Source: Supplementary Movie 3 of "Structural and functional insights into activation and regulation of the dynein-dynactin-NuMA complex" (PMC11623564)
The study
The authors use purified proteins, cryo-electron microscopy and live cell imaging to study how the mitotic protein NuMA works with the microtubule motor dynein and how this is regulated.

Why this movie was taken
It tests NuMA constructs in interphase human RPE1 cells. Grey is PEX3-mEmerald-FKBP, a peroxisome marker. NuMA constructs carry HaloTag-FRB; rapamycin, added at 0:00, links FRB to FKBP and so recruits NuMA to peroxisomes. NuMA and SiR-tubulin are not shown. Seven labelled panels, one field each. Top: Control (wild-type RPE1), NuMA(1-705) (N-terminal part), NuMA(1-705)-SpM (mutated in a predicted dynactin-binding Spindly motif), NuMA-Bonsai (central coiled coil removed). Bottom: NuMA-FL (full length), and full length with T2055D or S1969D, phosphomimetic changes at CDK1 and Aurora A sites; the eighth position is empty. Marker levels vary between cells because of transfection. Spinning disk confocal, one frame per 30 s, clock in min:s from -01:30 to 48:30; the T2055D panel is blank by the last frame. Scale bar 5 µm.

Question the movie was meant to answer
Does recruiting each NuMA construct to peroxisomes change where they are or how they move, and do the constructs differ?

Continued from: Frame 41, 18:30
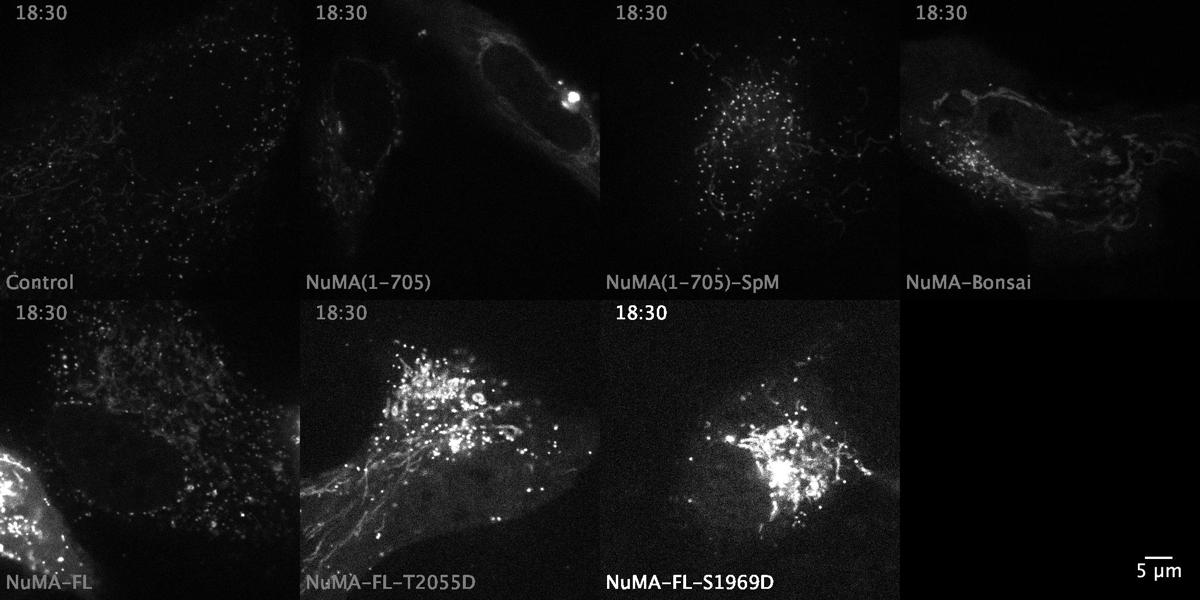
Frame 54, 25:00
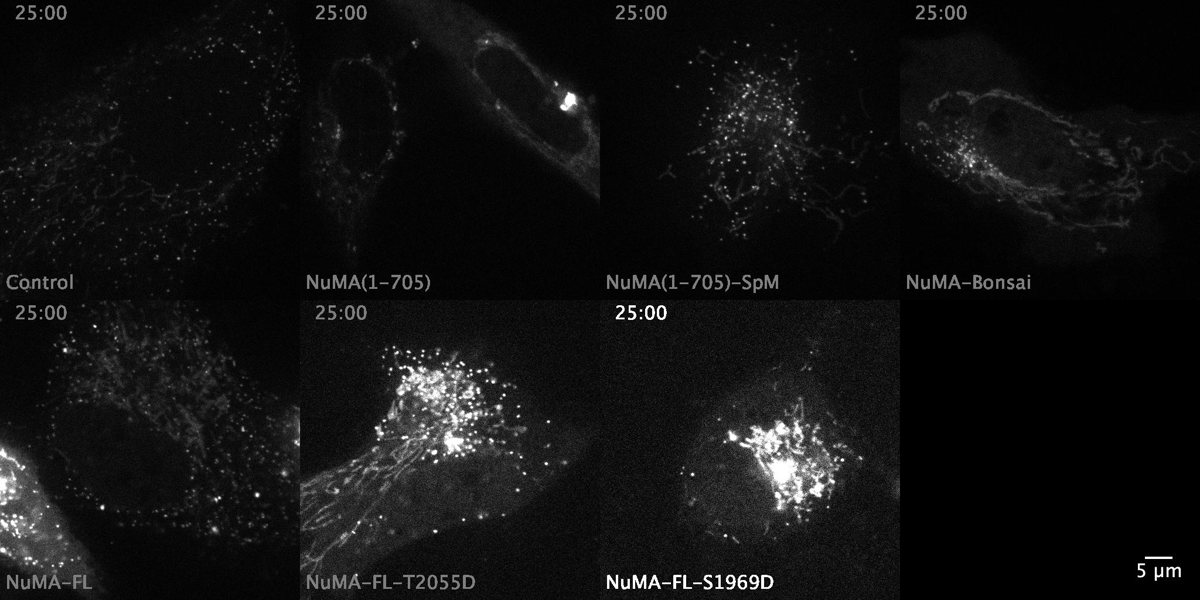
NuMA(1-705) still holds its peroxisomes in one compact knot beside the nucleus. The knot changes from round to more irregular as a satellite merges with its edge, and shifts slightly without shedding puncta, as expected for a cargo cluster held near the microtubule minus ends while being jostled. The neighbouring cell keeps only a faint patch and a loose scatter along its nucleus, so its earlier gathering has not been sustained in this focal plane.

The T2055D cell goes on adding to its clump at the nucleus-facing edge of the crowd, which grows and brightens although the cell as a whole is dimming. The probable mitochondrial threads in the extension stay outstretched, so the gathering is selective for peroxisomes. The broad crowd remains, so transport is slow and partial. S1969D keeps a bright core at the same place with fewer outlying puncta and strands; its nucleus and cell outline change too, so focus contributes, but the core itself is lasting.

Bonsai's one-sided group now has a small bright focus at the nuclear edge in several frames, brighter than at 12:00, with many puncta still loose around it. SpM, full-length and control peroxisomes remain dispersed.

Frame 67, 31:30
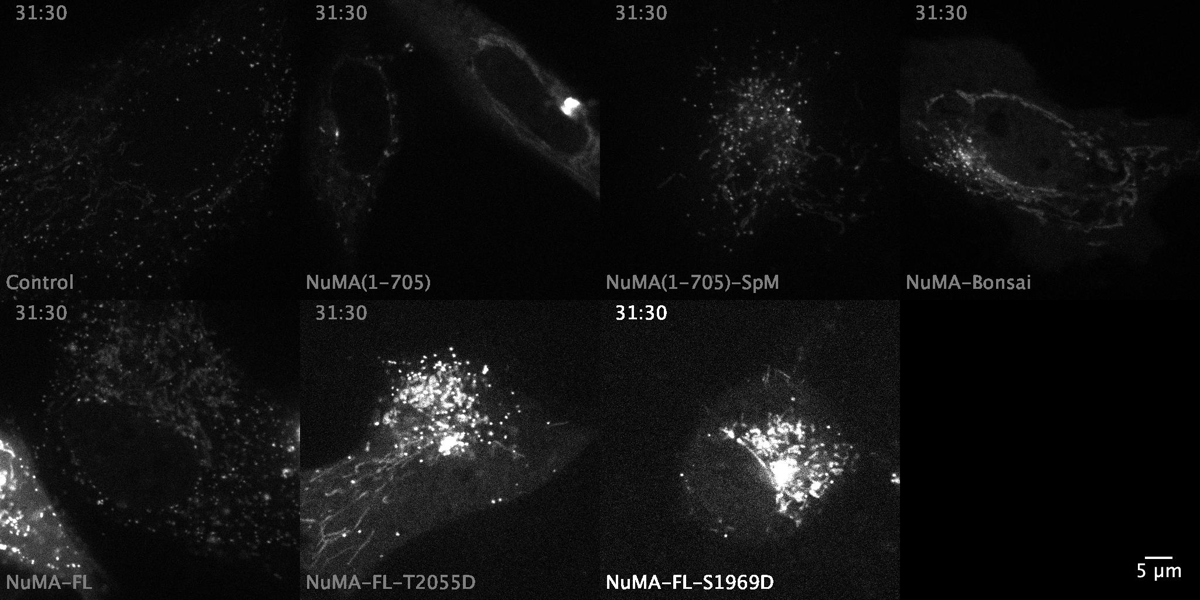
NuMA(1-705) still holds its peroxisomes at a single site. The knot beside the nucleus persists, rounded again after its irregular phase, with no stream of puncta leaving or arriving. This fits sustained minus-end-directed pulling or trapping, although one frame every 30 s cannot distinguish active holding from peroxisomes that have simply stuck together.

The T2055D cell keeps enriching its clump at the nucleus-facing edge of the crowd, with fluctuations along the way. Puncta around the far side of the nucleus fall by another third, while threads in the extension persist, though fainter. Slow selective gathering is therefore the likely process, but the broad outer crowd has not collapsed into the clump. S1969D keeps its bright core against the nucleus amid a wedge of separate puncta and strands, with only slight further concentration.

Bonsai's one-sided group loosens and tightens from frame to frame, yet its bright focus at the nuclear edge becomes more regular over the interval, so slow accumulation continues on top of the fluctuation. SpM, full-length and control peroxisomes stay dispersed; SpM's dimming probably reflects focus or bleaching.

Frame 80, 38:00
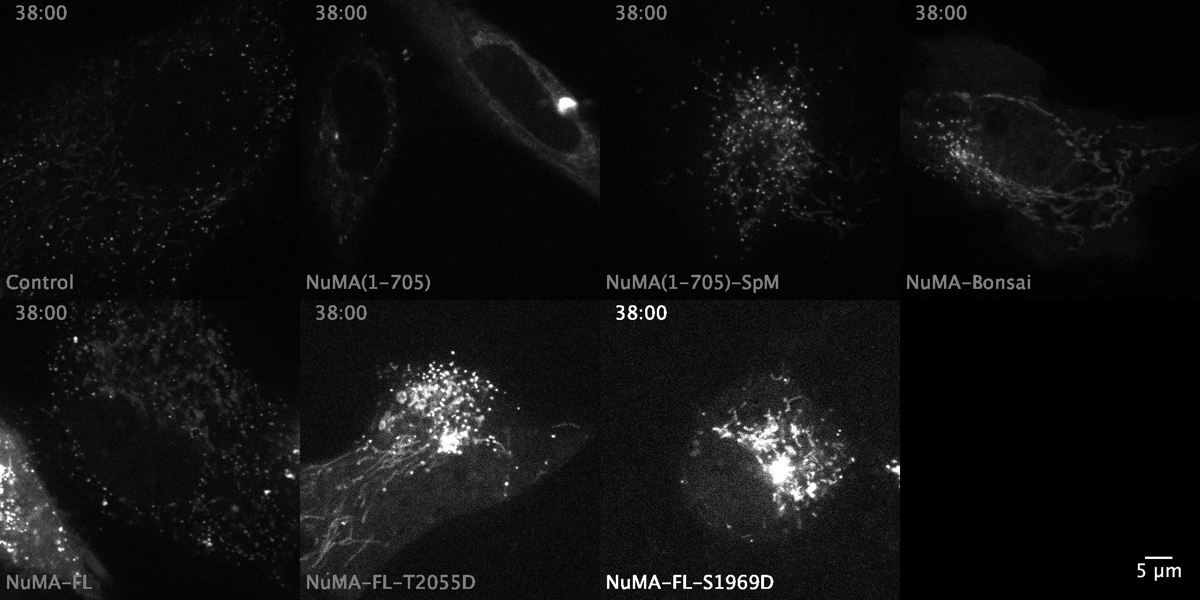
NuMA(1-705) keeps its peroxisomes gathered for another 6.5 min. The compact knot stays beside the nucleus with almost no separate puncta around it, so clustering, once complete, is not reversed. The neighbouring cell shows only a small patch and scattered puncta.

The T2055D cell strengthens its clump at the nucleus-facing edge, which grows from about 11 to 15 µm², while the broad crowd beyond it thins and dims. Single arrivals cannot be followed at 30 s intervals, and bleaching takes part of the crowd's signal, but the clump enlarges despite that bleaching, so slow inward delivery probably continues. Ring-like PEX3 structures become clearer within the outer crowd. They are probably swollen mitochondria or enlarged peroxisomes with PEX3 on their membranes, perhaps a result of high expression, and focus may also reveal them.

S1969D's core remains bright while the surrounding puncta and branched strands rearrange and thin. Bonsai's one-sided group loosens slightly at 38:00 but keeps its average concentration, so its accumulation stays partial. SpM, full-length and control peroxisomes remain dispersed.

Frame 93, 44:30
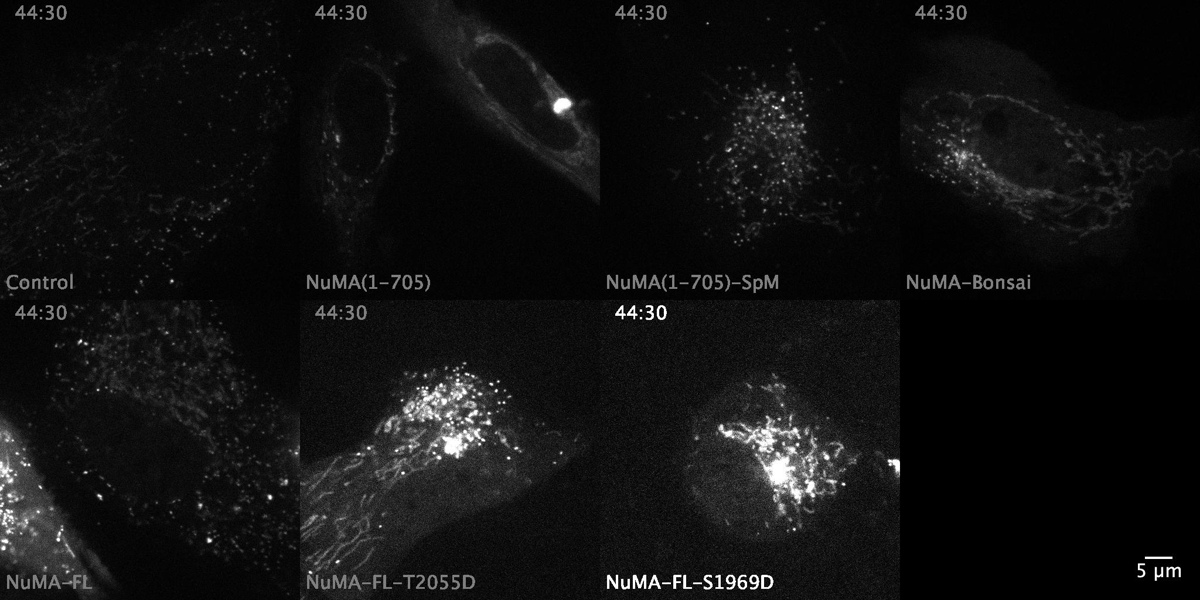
NuMA(1-705) still holds its peroxisomes at one site, 44 min after rapamycin. The knot beside the nucleus changes outline and shifts slightly, but no puncta leave it, and the neighbouring cell keeps only its small patch and scatter.

Bonsai peroxisomes remain on one side of the nucleus, and several keep bunching around a small bright focus at its edge. Individual frames loosen and tighten, but on average the group is now nearly twice as concentrated as before 12:00. This fits slow dynein delivery toward a minus-end focus, with puncta not captured tightly enough to form a knot.

The T2055D clump holds its size at the nucleus-facing edge and stands out more as the crowd thins. A gap between it and the outer puncta widens around 42:30, then partly fills, so delivery is intermittent or slow by now. The rings lose clarity and the threads look shorter, which focus drift could explain, though mitochondrial fragmentation is possible. S1969D keeps its core while the surrounding strands rearrange. SpM, full-length and control peroxisomes stay dispersed, so the differences between constructs are stable.

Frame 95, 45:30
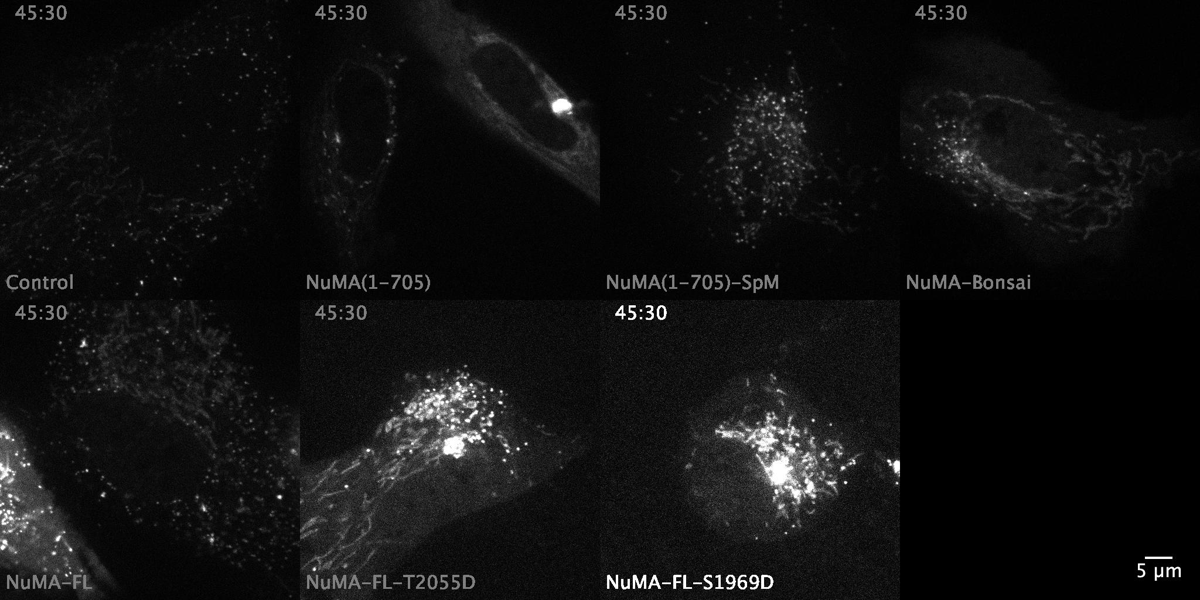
The T2055D cell still keeps its peroxisomes in two populations. The clump at the nucleus-facing edge becomes rounder and stands clearer of the outer crowd over this minute, but the crowd stays broad and no stream of puncta joins the clump. Local packing of peroxisomes already delivered, or a small focus change, would explain the new outline. The probable mitochondrial threads in the extension remain long and branched, which weakens the fragmentation raised at 44:30.

Bonsai peroxisomes keep their bright focus at the nuclear edge while the puncta around it shift and spread slightly by 45:30. The focus is therefore a lasting feature with loose surroundings, as expected for weak or incomplete capture.

NuMA(1-705) keeps its knot in place beside the nucleus. S1969D keeps its core while nearby strands look more broken into puncta, without net tightening. SpM, full-length and control peroxisomes remain dispersed.

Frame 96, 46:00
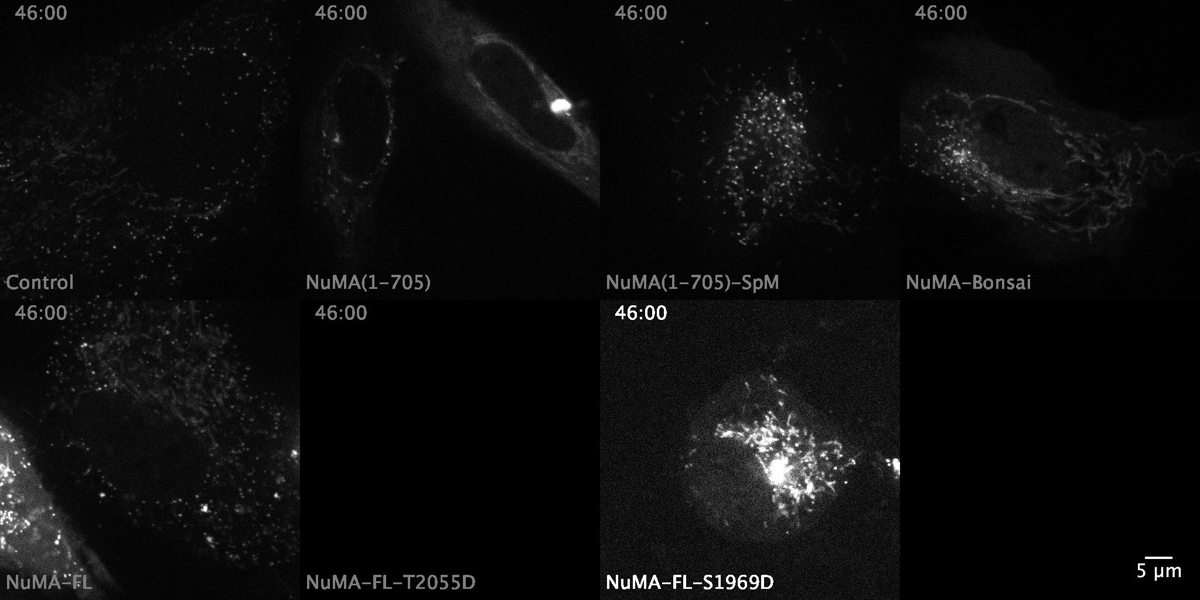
The T2055D cell's record ends here: its whole panel goes blank within 30 s, cytoplasmic haze and background included, so the recording has stopped rather than the cell losing PEX3 or its peroxisomes. Its last readable state, at 45:30, is therefore its endpoint: a clump of roughly 16 µm² at the nucleus-facing edge, absent before the drug, beside a broad crowd that never collapsed into it. Mimicking CDK1 phosphorylation therefore went with slow, partial gathering in this one cell, whose crowded start makes the extent hard to judge.

The other cells hold their arrangements. NuMA(1-705) keeps its peroxisomes in the knot beside the nucleus, still consistent with sustained dynein pulling or trapping. Bonsai peroxisomes draw slightly closer together around their focus within the one-sided group. S1969D keeps its bright core while the strands around it look more continuous, so the fragmentation into puncta hinted at 45:30 was not lasting. SpM, full-length and control peroxisomes remain dispersed.

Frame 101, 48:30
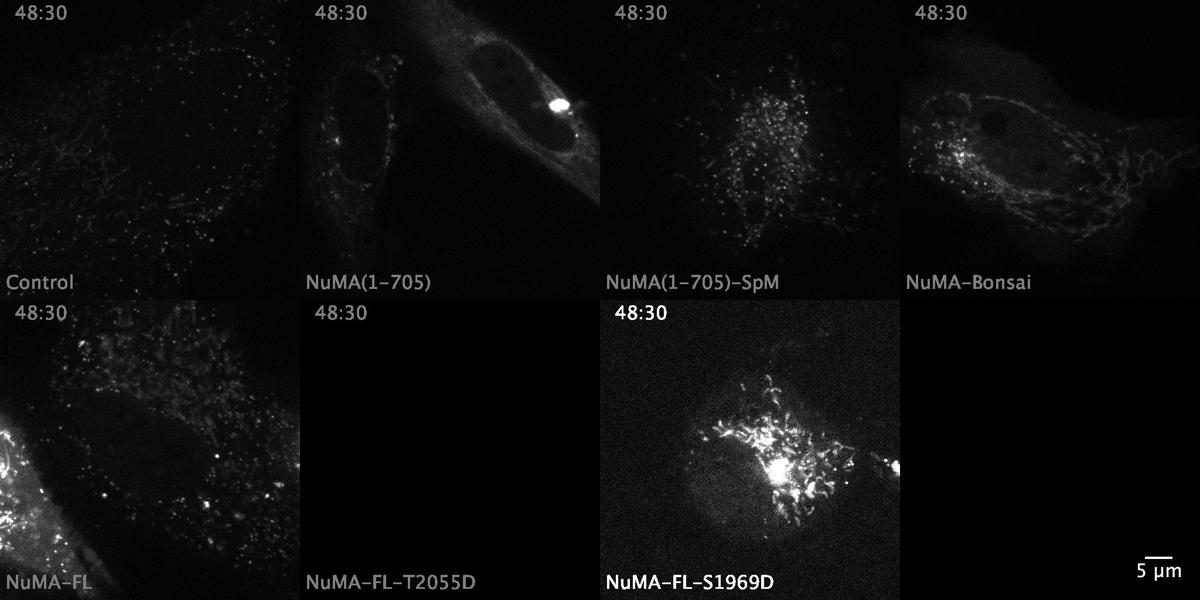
The system ends at steady state for the strongest construct: 48 min after rapamycin, NuMA(1-705) still holds its peroxisomes in one compact knot against the nucleus, while the neighbouring cell keeps only small patches along its nuclear edge. SpM peroxisomes remain separate puncta in a broad patch, so "dispersed" in earlier notes should be read as uncollapsed rather than evenly spread. That contrast with NuMA(1-705) supports dynactin binding through the Spindly motif as necessary for dynein activation, although it rests on very few cells and NuMA recruitment is not shown.

Bonsai's one-sided group keeps a bright focus at the nuclear edge with loose puncta around it and no knot, consistent with effective relocation but incomplete capture. Full-length peroxisomes dim at 48:00 together with their neighbour's and recover 30 s later, still scattered, so this is focus and not a response. Autoinhibition or nuclear retention could explain that inactivity, but the movie cannot separate them. S1969D ends with a compact core that was not distinct before the drug, amid strands and puncta that never joined it. That suggests partial gathering, but the display is saturated there and the cell began crowded, so relief of inhibition by this phosphomimetic is likely rather than shown. Control peroxisomes stay scattered.

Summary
Rapamycin links PEX3-FKBP on peroxisomes to NuMA-FRB. A construct that activates dynein should carry peroxisomes toward microtubule minus ends, usually near the nucleus. Before the drug, control, NuMA(1-705) and full-length peroxisomes were scattered, Bonsai's lay mostly in one end of the cell, and SpM, T2055D and S1969D were already crowded on one side of the nucleus. Defocus hid many cells around 00:00 to 03:00. NuMA(1-705) peroxisomes were nevertheless converging by 01:00, formed a star-shaped group by 03:30 and rounded into one knot of about 12 µm² by 12:00 that lasted to 48:30; the neighbouring cell's patch peaked around 06:00 to 07:00 and then faded. Bonsai peroxisomes moved almost as early: by 03:30 they had shifted about 12 µm, from one end of the cell to the nucleus's other end, and then concentrated slowly without forming a knot.

T2055D showed no gathering until about 09:30 to 12:00, then built a clump that grew to 45:30 while puncta around its nucleus dwindled. S1969D developed a compact core from about 07:30 to 12:00. SpM, full-length and control peroxisomes never collapsed.

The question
Partly answered. Recruiting NuMA(1-705) clearly changes peroxisome position (compare -00:30, 03:30 and 12:00), and SpM's failure to do so supports dynactin binding through the Spindly motif as necessary, in line with that mutant's failure to recruit dynein to the mitotic cortex (PMC6037482). Bonsai clearly relocates peroxisomes (-00:30 versus 04:30) but packs them loosely. Full length resembles the control throughout, consistent with autoinhibition or nuclear retention; purified full-length NuMA did support dynein motility in another study, so inhibition may be incomplete or depend on conditions (PMC11812572). T2055D gathers some peroxisomes slowly (07:30 versus 38:00), and S1969D probably does too (-01:30 versus 38:00), although saturation and bleaching exaggerate its contrast. Only one or two cells represent each construct, NuMA recruitment, NuMA level and microtubules are not shown, and 30 s sampling cannot measure runs or speeds.

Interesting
1. PEX3-marked threads, probably mitochondria, stay extended while puncta gather in NuMA(1-705), Bonsai and T2055D; in Bonsai they remain in focus in the very region the puncta leave. If they carry PEX3-FKBP, they should recruit NuMA too. Anchoring, opposing kinesins or too few linkers could resist dynein. Confidence: high for the difference, low for the cause. Test with a mitochondrial marker, NuMA-Halo imaging and varied PEX3 levels.

2. The responses differ in timing: about 1 min for NuMA(1-705), within 3.5 min for Bonsai and about 10 min for T2055D, which keeps a crowd outside its clump. Mimicking one phosphorylation may relieve inhibition only partly, or full-length NuMA may leave the nucleus slowly. Confidence: moderate for the order, low for the cause. Test by measuring NuMA per peroxisome against its movement, with double phosphomimetics and mutants lacking the nuclear localization signal.

3. Relocation and packing separate: Bonsai peroxisomes travel early yet stay loose, while the NuMA(1-705) knot never disperses. The knot may need continuous dynein pulling, or its peroxisomes may have stuck together through NuMA. Confidence: high for the contrast in these cells, low for the mechanism. Test by inhibiting dynein or depolymerising microtubules after clustering, with a centrosome marker and z-stacks.

